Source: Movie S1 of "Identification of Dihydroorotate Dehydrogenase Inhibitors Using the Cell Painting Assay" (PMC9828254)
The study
The authors use image-based profiling to look for compounds that affect pyrimidine synthesis, including through the enzyme DHODH. They then follow cell growth with compounds, with or without added uridine, a pyrimidine source that bypasses de novo synthesis.

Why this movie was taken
It is the solvent control (DMSO, no added uridine) for the growth experiments. HCT116 cells, a human colorectal cancer line, were seeded at 2,000 per well in 96-well plates, left overnight, given fresh medium and imaged in an IncuCyte. Single panel, label-free greyscale transmitted light, no fluorescent markers. The field is 1.70 x 1.27 mm; scale bar 300 µm. The printed clock runs from day 0, 0:00 to day 3, 1:00. Methods state imaging every 2 h; the frame count suggests about hourly.

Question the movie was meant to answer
How do cell coverage, arrangement and shape behave over about three days in the control condition?

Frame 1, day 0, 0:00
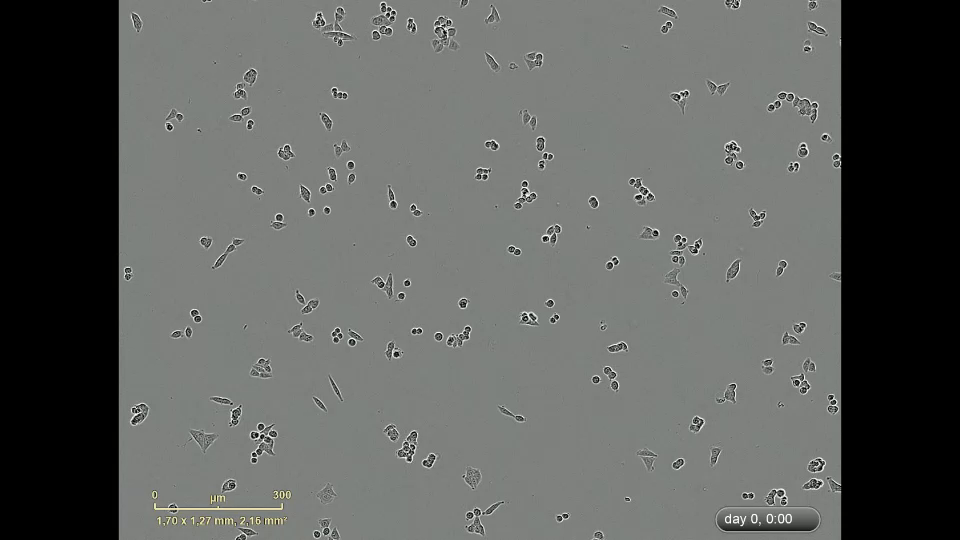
HCT116 cells are epithelial-type colorectal cancer cells that grip the dish through integrins, spread by actin-driven protrusion, and hold neighbours through cadherin junctions, so dividing cells tend to build islands. In culture they typically double in somewhat under a day. Each round needs pyrimidine nucleotides for DNA, RNA, and the UDP-sugars and CDP-lipids that build glycans and membranes. Cells make them de novo, with DHODH oxidising dihydroorotate to orotate at the inner mitochondrial membrane, or salvage uridine through uridine-cytidine kinase. The treatment is not marked in the frames. If this is the DMSO control, the de novo route should carry growth all the way to a closed sheet; if DHODH is blocked without added uridine, growth should slow once stored nucleotides run down, while open substrate remains.

At the start the population is sparse, with cells covering less than a tenth of the substrate as singles, pairs and small clusters, so space is not limiting. Some cells have flattened into spindles or polygons, showing firm adhesion, but many remain round and refractile. They are too numerous to be all in mitosis; most are probably still weakly spread after seeding or the medium change, though some may be dividing or dying. Touching pairs could be recent daughters or cells that settled together; one frame cannot tell.

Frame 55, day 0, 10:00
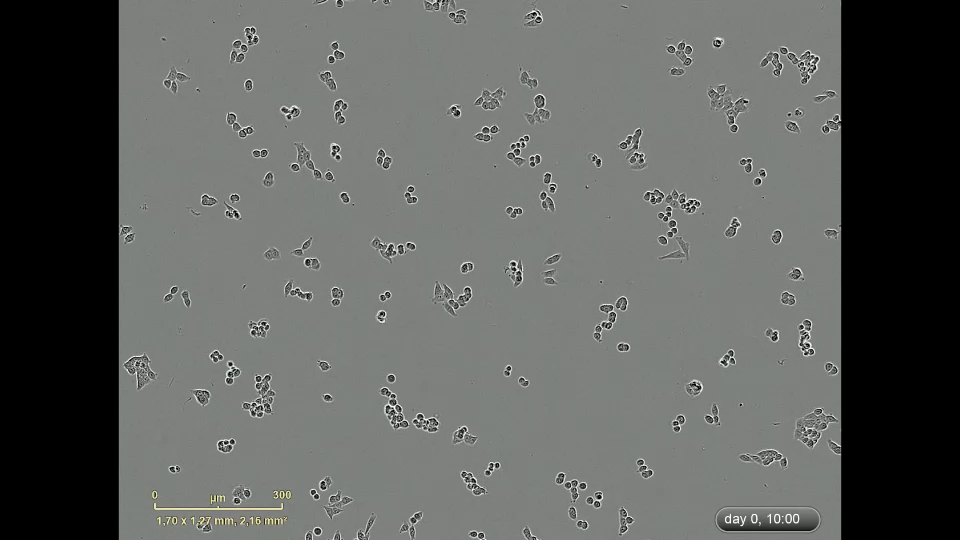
The HCT116 cells are gathering into small islands, their grip on the dish keeps changing, and the first divisions are visible. Right of centre, two spindles joined end to end stay stretched to 7:00; one is a round cell at 8:00 and two small touching bodies at 9:00, and its partner is also replaced by two bodies within that hour. Rounding then doubling, at this pace and with no neighbour to hide a cell, fits mitosis and cytokinesis. The daughters are still round at 10:00. Isolated single cells become fewer, and some groups near both side edges now hold flat polygonal cells packed edge to edge. Coverage rises by about a quarter but stays low. The whole field jumps early on, so matching shifts are not migration.

Spreading is reversible. A lone spindle rounds up by about 4:00, is still round at 8:00 and only slightly respread at 10:00, too long for an ordinary mitosis of about an hour. A flat rosette present at 4:00 to 5:00 becomes a compact knot of rounded cells by 10:00, through division, contraction or both. Incomplete attachment after seeding is therefore not enough: actomyosin tension probably competes with weak integrin adhesion. Nucleotide supply cannot yet be judged.

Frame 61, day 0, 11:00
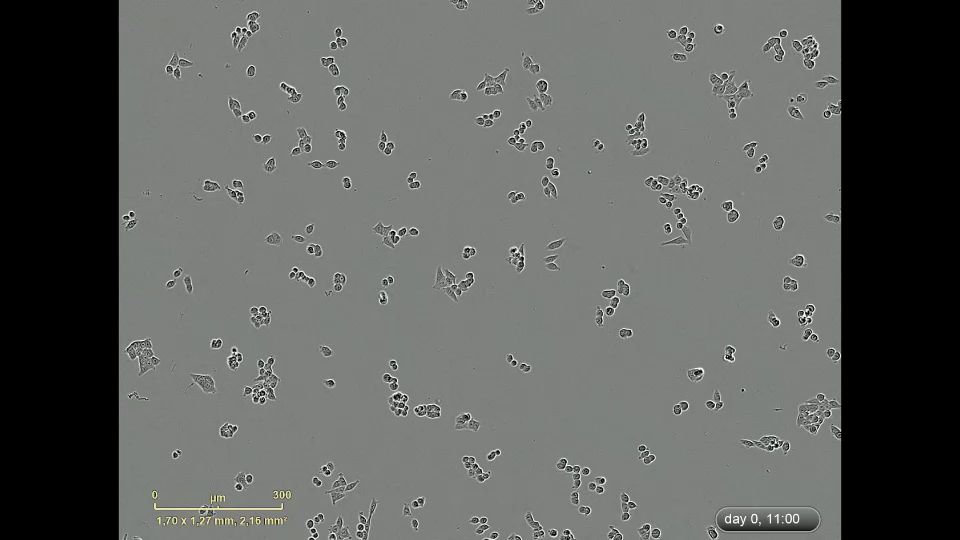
The HCT116 cells are still rearranging, with more local respreading than growth in this hour. A compact, rounded group near the left side opens into a broad polygonal patch with a drawn-out corner, and a rounded cluster in the upper middle flattens into a low pair. This probably reflects new actin-driven protrusion anchored by integrin contacts. Traffic runs the other way too: a spindle at the end of a short chain rounds up, so adhesion remains in flux.

Cell contacts are equally changeable. In the upper-left part of the field, the outer cell of a chain separates from its island and becomes aligned end to end with a formerly separate neighbour; both stretch into bipolar shapes, so islands can lose cells as well as gather them. The shared displacement of the whole field is a stage shift, not migration. I see no unambiguous division, and coverage stays low, so this hour says little about pyrimidine supply.

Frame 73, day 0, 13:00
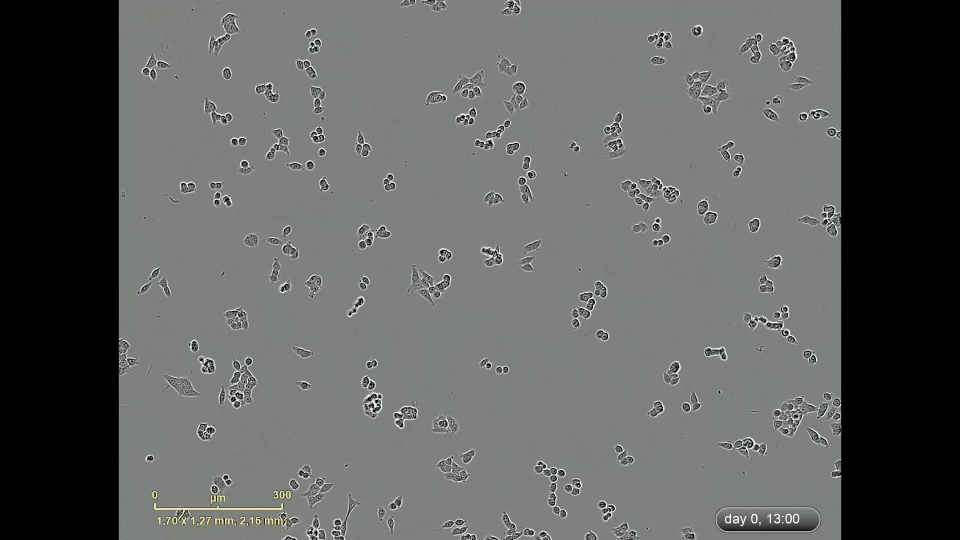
The HCT116 cells are still trading rounded for spread shapes in both directions, and coverage creeps up by less than a tenth over the two hours. Spreading is clearest in a small left-side island whose plump, rounded members flatten into an edge-to-edge polygonal patch; near it, a lone cell draws out into a spindle. Actin-driven protrusion on new integrin contacts probably drives both, while cadherin junctions could hold the island together.

Retraction runs in parallel. A flat polygonal group in the upper middle is already compact after one hour and then a knot of rounded cells, and two long cells to the right of centre lose their extended shape, consistent with actomyosin contraction outpacing adhesion. In the end-to-end spindle pair, one partner has become round while the other stays stretched; this could be mitotic entry or detachment, and daughters would decide it. A refractile, beaded chain that swings round and lengthens is loosely attached, possibly dying. No division in these two hours is unambiguous.

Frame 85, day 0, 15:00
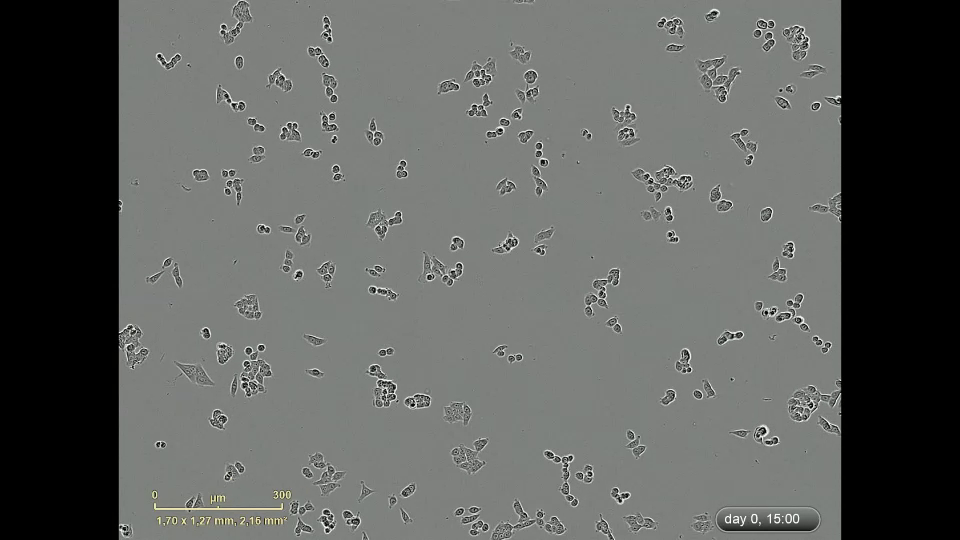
The HCT116 cells are still cycling between gripping and letting go, each island on its own schedule. Near the upper left corner, a flat group of about four spread cells balls up within one hour and ends as a loose chain of refractile spheres. Several neighbours rounding together fits loss of adhesion or a shared contraction better than mitosis. Near the bottom, a cell tethered by a long process becomes a short triangle by 14:00, as expected when a rear adhesion releases and actomyosin recoils the tail.

Reattachment takes place alongside. Left of centre, a rounded cluster spreads over the two hours into a jagged flat patch, and two refractile clumps below it loosen until individual cells show. A beaded chain swings round, then flattens at one end, which weakens my suggestion that such chains are dying.

Spreading changes footprint without adding cells, so the slow rise in coverage at this stage is a poor proxy for pyrimidine-dependent growth. These two hours bring no clean division like that of the isolated spindle pair earlier.

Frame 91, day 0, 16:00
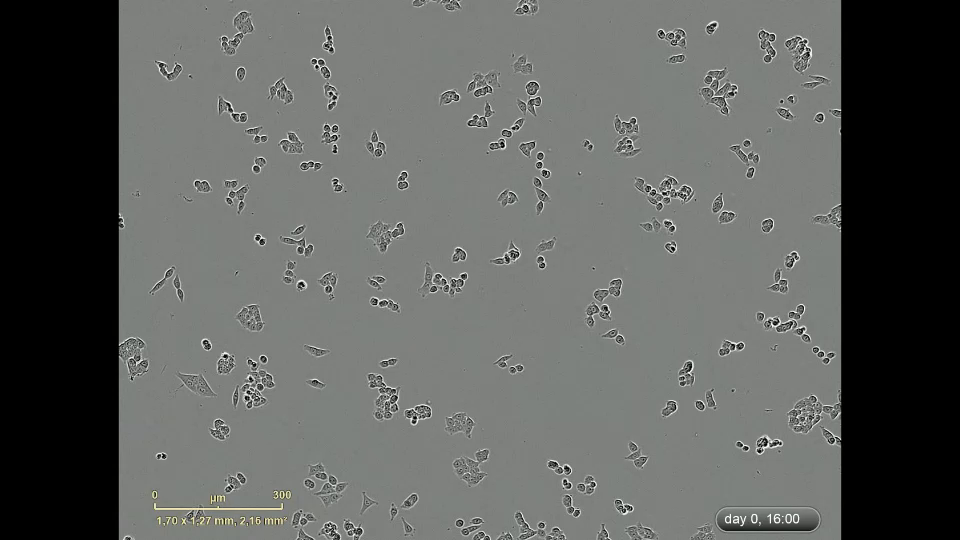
The HCT116 cells continue to exchange adhesion for rounding, but some islands are consolidating. Left of centre, a jagged patch takes in the knot of plump cells at its lower edge. By 16:00 the knot has flattened against its neighbours, probably through protrusion on new integrin contacts with cadherin junctions keeping the edges together. A compact cluster below it also loosens and spreads.

Retraction persists elsewhere. To the right of that patch, a flat triangular cell is replaced by rounded bodies beside a neighbour that stays stretched, so grip differs even within one island. A broad flat group in the upper right also draws in.

One pair on the left now shows three bodies, a division candidate, though a previously overlapped cell emerging would look the same. A single round cell with clumped dark contents becomes rounder and more refractile, which could be mitosis or death; its fate will tell. Coverage is about 7% higher than an hour earlier, mostly from flattening, since far fewer than one cell in fourteen visibly divides.

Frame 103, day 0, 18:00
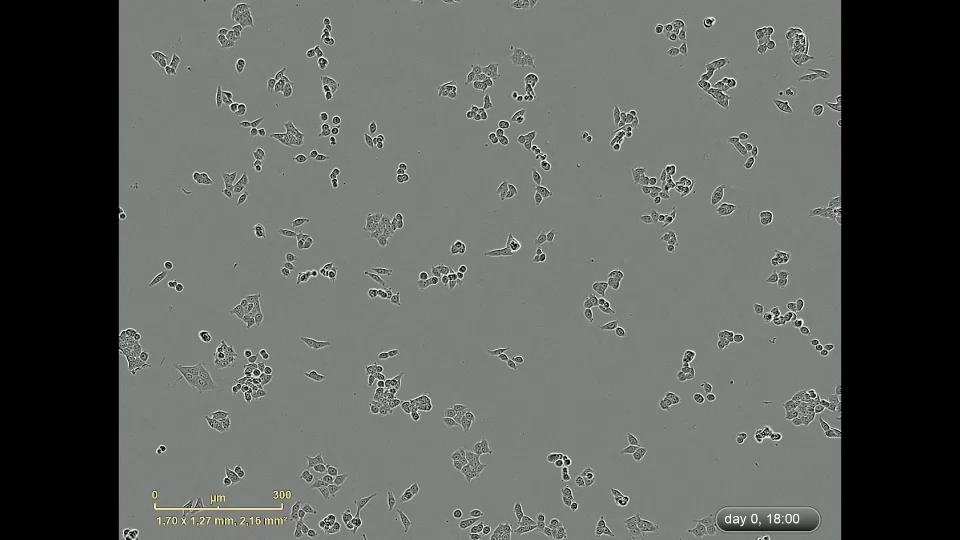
The HCT116 cells now divide at several sites, alongside continued adhesion cycling. In a trio of spindles at the left edge, one cell is stretched at 16:00, round at 17:00 and two small bodies beside a round neighbour at 18:00, the order and pace of mitotic rounding and cytokinesis. Near the upper middle, a spindle beside a large round cell is still stretched at 17:00, but an hour later small round bodies occupy its place. Right of centre in the lower half, an elongated cell next to a round one is likewise replaced by two bodies. Division is likely in each, though hourly sampling misses the furrow and hidden cells could separate.

A refractile round cell with dark contents, left of centre, gives way to a short chain of smaller bodies, which favours mitosis over death but does not exclude fragmentation. A compact refractile body right of centre opens into a small cluster that spreads, showing that its cells are viable.

A tall triangular cell near the centre retracts after 17:00, while a rounded lower-left cluster flattens. Substrate remains plentiful.

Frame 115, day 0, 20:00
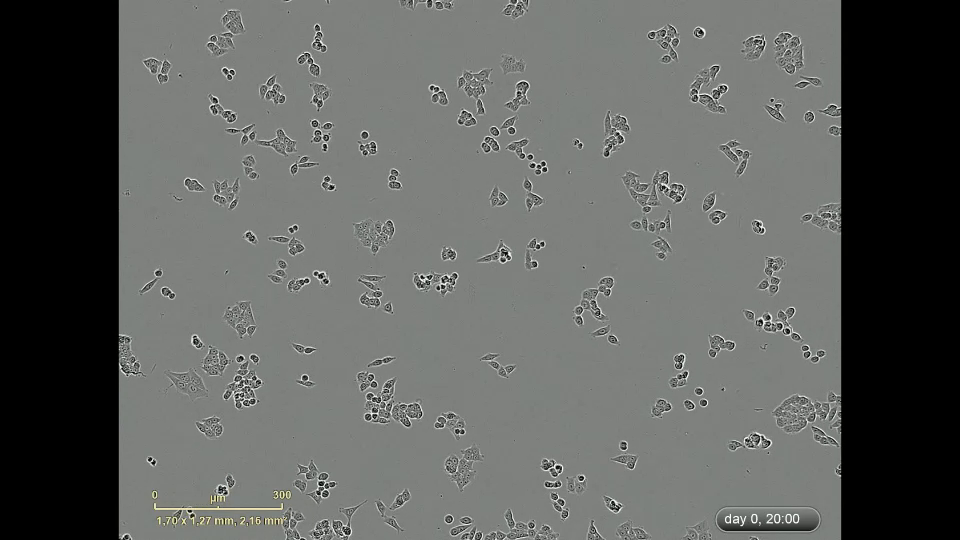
The HCT116 cells continue to multiply while their islands keep cycling adhesion. The cleanest division candidate is an isolated oval cell near the upper left: it rounds by 19:00 and is two or three small, touching bodies by 20:00. With no neighbour to hide daughters, mitosis is the best reading, though three bodies could mean abnormal division or fragmentation; respreading will decide. Right of centre, one cell of a flat pair is likewise replaced by two small round bodies between 19:00 and 20:00, fast enough for rounding and cytokinesis between frames.

Spreading continues beside this. A plump cluster near the upper right corner flattens into a jagged patch, probably by actin-driven protrusion on new integrin contacts, and right of centre a tall triangular cell spreads into the gap within a mixed island. A flat group in the lower middle instead breaks into rounded bodies, through contraction, division or both.

These divisions fit adequate pyrimidine supply, but cannot show whether DHODH or salvage provides it.

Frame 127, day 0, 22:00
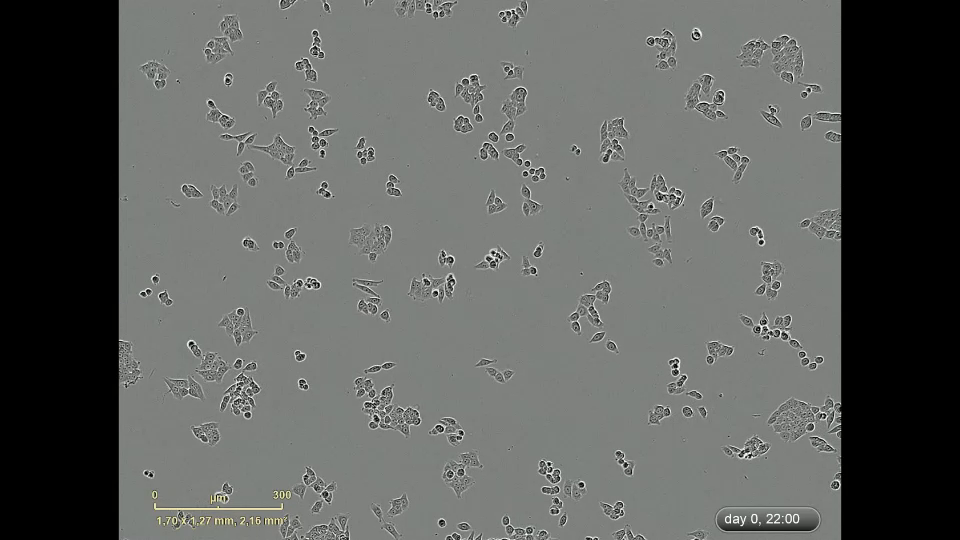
The HCT116 cells keep dividing, and some islands now reach each other. In the upper right, two neighbouring islands touch at one pointed corner by 21:00 and still share only that narrow bridge at 22:00, with open substrate on either side of it. A protruding edge cell probably made first contact; whether a lasting cadherin junction follows is not shown.

The best division candidate is a spindle at the left: still stretched at 21:00, it is gone an hour later, with two small round bodies near its former place. In two flat upper-left and upper-middle islands, a single round body appears by 22:00 while neighbours stay spread, which fits mitotic rounding better than island-wide loss of grip. The isolated oval cell I called the cleanest division has not respread; its bodies look compact again, so that reading is weaker.

Adhesion cycling persists. A refractile cluster near the centre flattens into a polygonal patch after 21:00, while the tall triangular cell in the mixed island loses its shape, so its spreading was temporary. In the lower right, a triangular cell beside a round one gives way to a chain of round bodies, through retraction, division or both.

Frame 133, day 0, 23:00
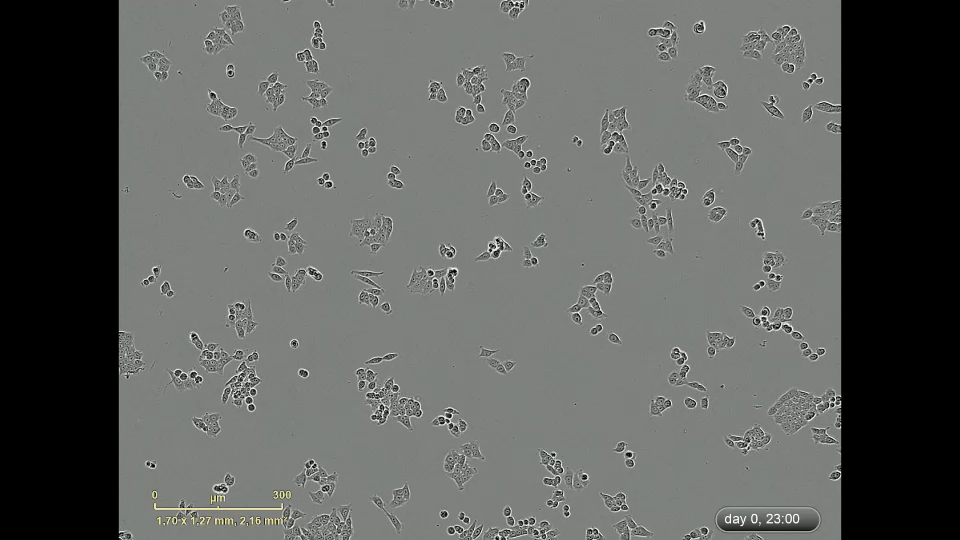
The HCT116 cells give another clear division. A lone spindle below the branching island right of centre is flat at 22:00, and an hour later two similar small round bodies sit touching in its place. Its nearest neighbour stays single and spread, and no cell nearby could have been hidden, so rounding followed by cytokinesis is the best reading; the furrow itself fell between frames. Near the centre, a three-cell group gains a body in the same hour as one spread cell gives way to two small stacked ones. At the upper right, the triangular cell beside a round one likewise becomes two round bodies.

Adhesion cycling continues. A refractile clump near the centre flattens into a small patch, while a flat lower-left group becomes a row of round bodies, through retraction, division or both. The isolated oval cell, my earlier "cleanest" candidate, remains compact and unresolved.

These divisions add cells before area, because new daughters are still rounded. They fit sufficient nucleotide supply for now without identifying its source, which could include stored pools.

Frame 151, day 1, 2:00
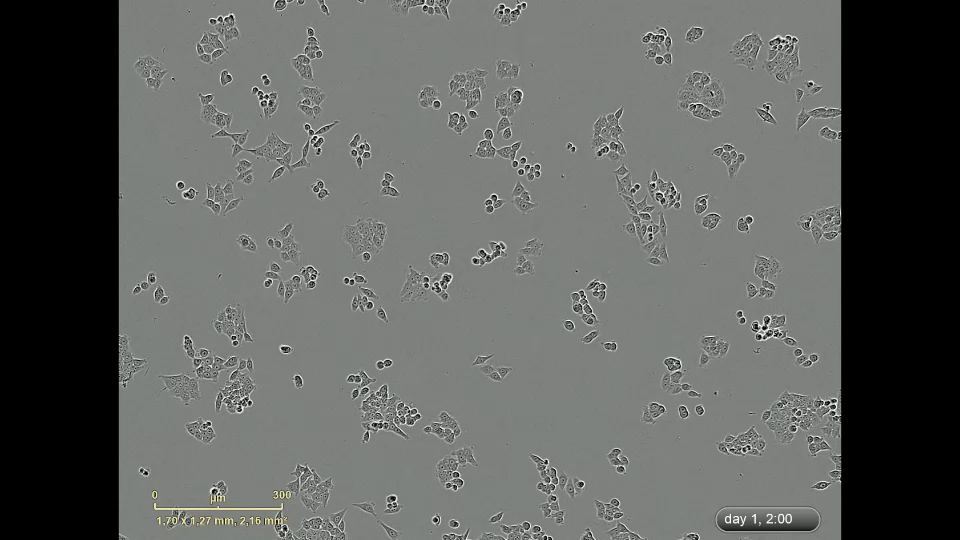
The HCT116 cells now show a division in sequence. The solitary spindle beside the daughter pair I described below the branching island right of centre stays spread at 0:00, is a single round cell at 1:00, and by 2:00 is two touching bodies. That order and pace fit mitotic rounding, when cells release most adhesions and stiffen their actin cortex, followed by cytokinesis. The earlier daughters have meanwhile lengthened side by side, so they probably survived and are regaining grip.

Islands also gain connected area. The ring-shaped upper-right island fills its central gap by 1:00, probably through spreading and cadherin contacts, perhaps with new daughters. The lower-left row of round bodies is a flat polygonal patch again, so its rounding was reversible. At the left, a bipolar cell stretches to bridge an island and a small cluster.

Grip still fails elsewhere: the branching island ends as a chain of rounded bodies, and round cells appear along one upper-right island's edge, through mitosis, retraction or both.

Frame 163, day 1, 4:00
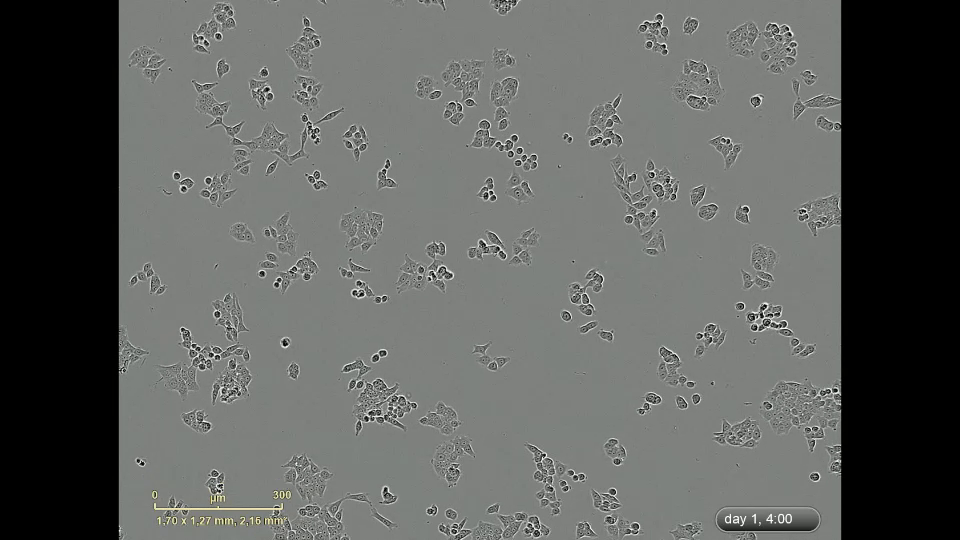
The HCT116 cells keep dividing while their islands pull apart and regrip. A small flat island at the upper right has one round cell at its upper edge at 3:00 and two smaller bodies side by side at 4:00, the order expected of mitotic rounding and cytokinesis. The daughter pair that formed below the branching island by 2:00 already has a flatter, pointed outline, probably rebuilding integrin contacts, which supports a viable division.

Tension also breaks islands. The long ribbon of flat cells right of centre is continuous at 2:00, narrows, and by 4:00 has shed a small group at its lower end; rounding of cells just above the break, perhaps for mitosis, probably weakened the link. At the upper right, the island whose top edge had rounded is now ringed by round bodies along its top and outer side, while several cells in its middle stay flat and joined; mitosis and retraction at the margin could both contribute. A lone spindle nearby, which carries a small refractile body on its flank, rounds up between 2:00 and 4:00; whether it divides remains open.

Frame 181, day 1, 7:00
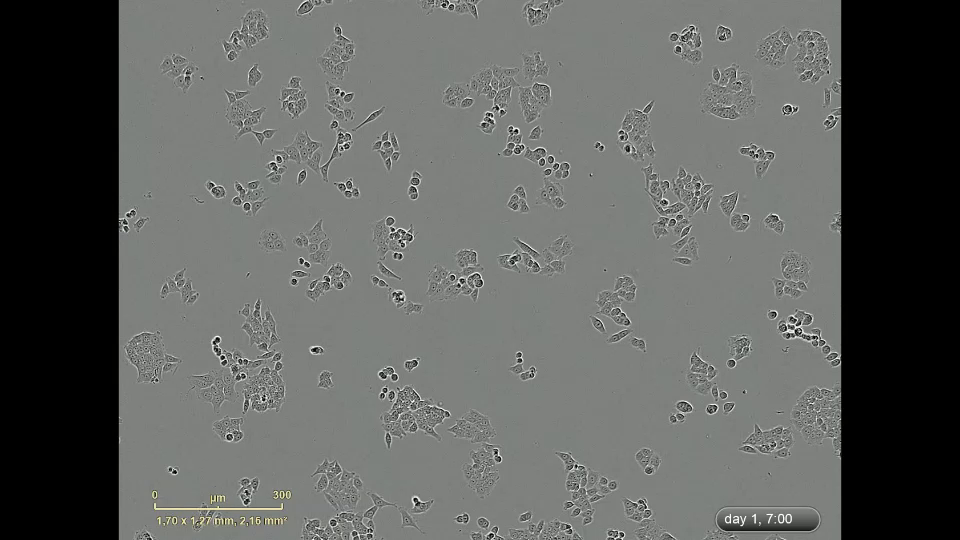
The HCT116 cells are dividing and regaining grip after division. At the left, an oval cell beside a spindle stays single to 6:00 and is two small touching bodies by 7:00, the pace of mitotic rounding and cytokinesis. Left of centre, a round pair flattens from 6:00 and spreads alongside its neighbour by 7:00; if they are daughters, they rebuild integrin contacts in about two to three hours.

One flat island left of centre rounds up only on one side, progressively over the three hours, while its other half stays spread. More bodies appear there, so divisions probably contribute, along with retraction. Elsewhere a rounded upper-left group and the upper-right island with the rounded rim become cohesive patches again, so that rounding was reversible.

The upper-right cell left open earlier has not divided: it remains one round body, and the smaller body touching it was already attached while it was a spindle. After more than three hours round, an ordinary mitosis is becoming unlikely; arrest, loss of grip or early death remain possible. A stage shift brings new islands into view, so raw fields cannot be compared directly.

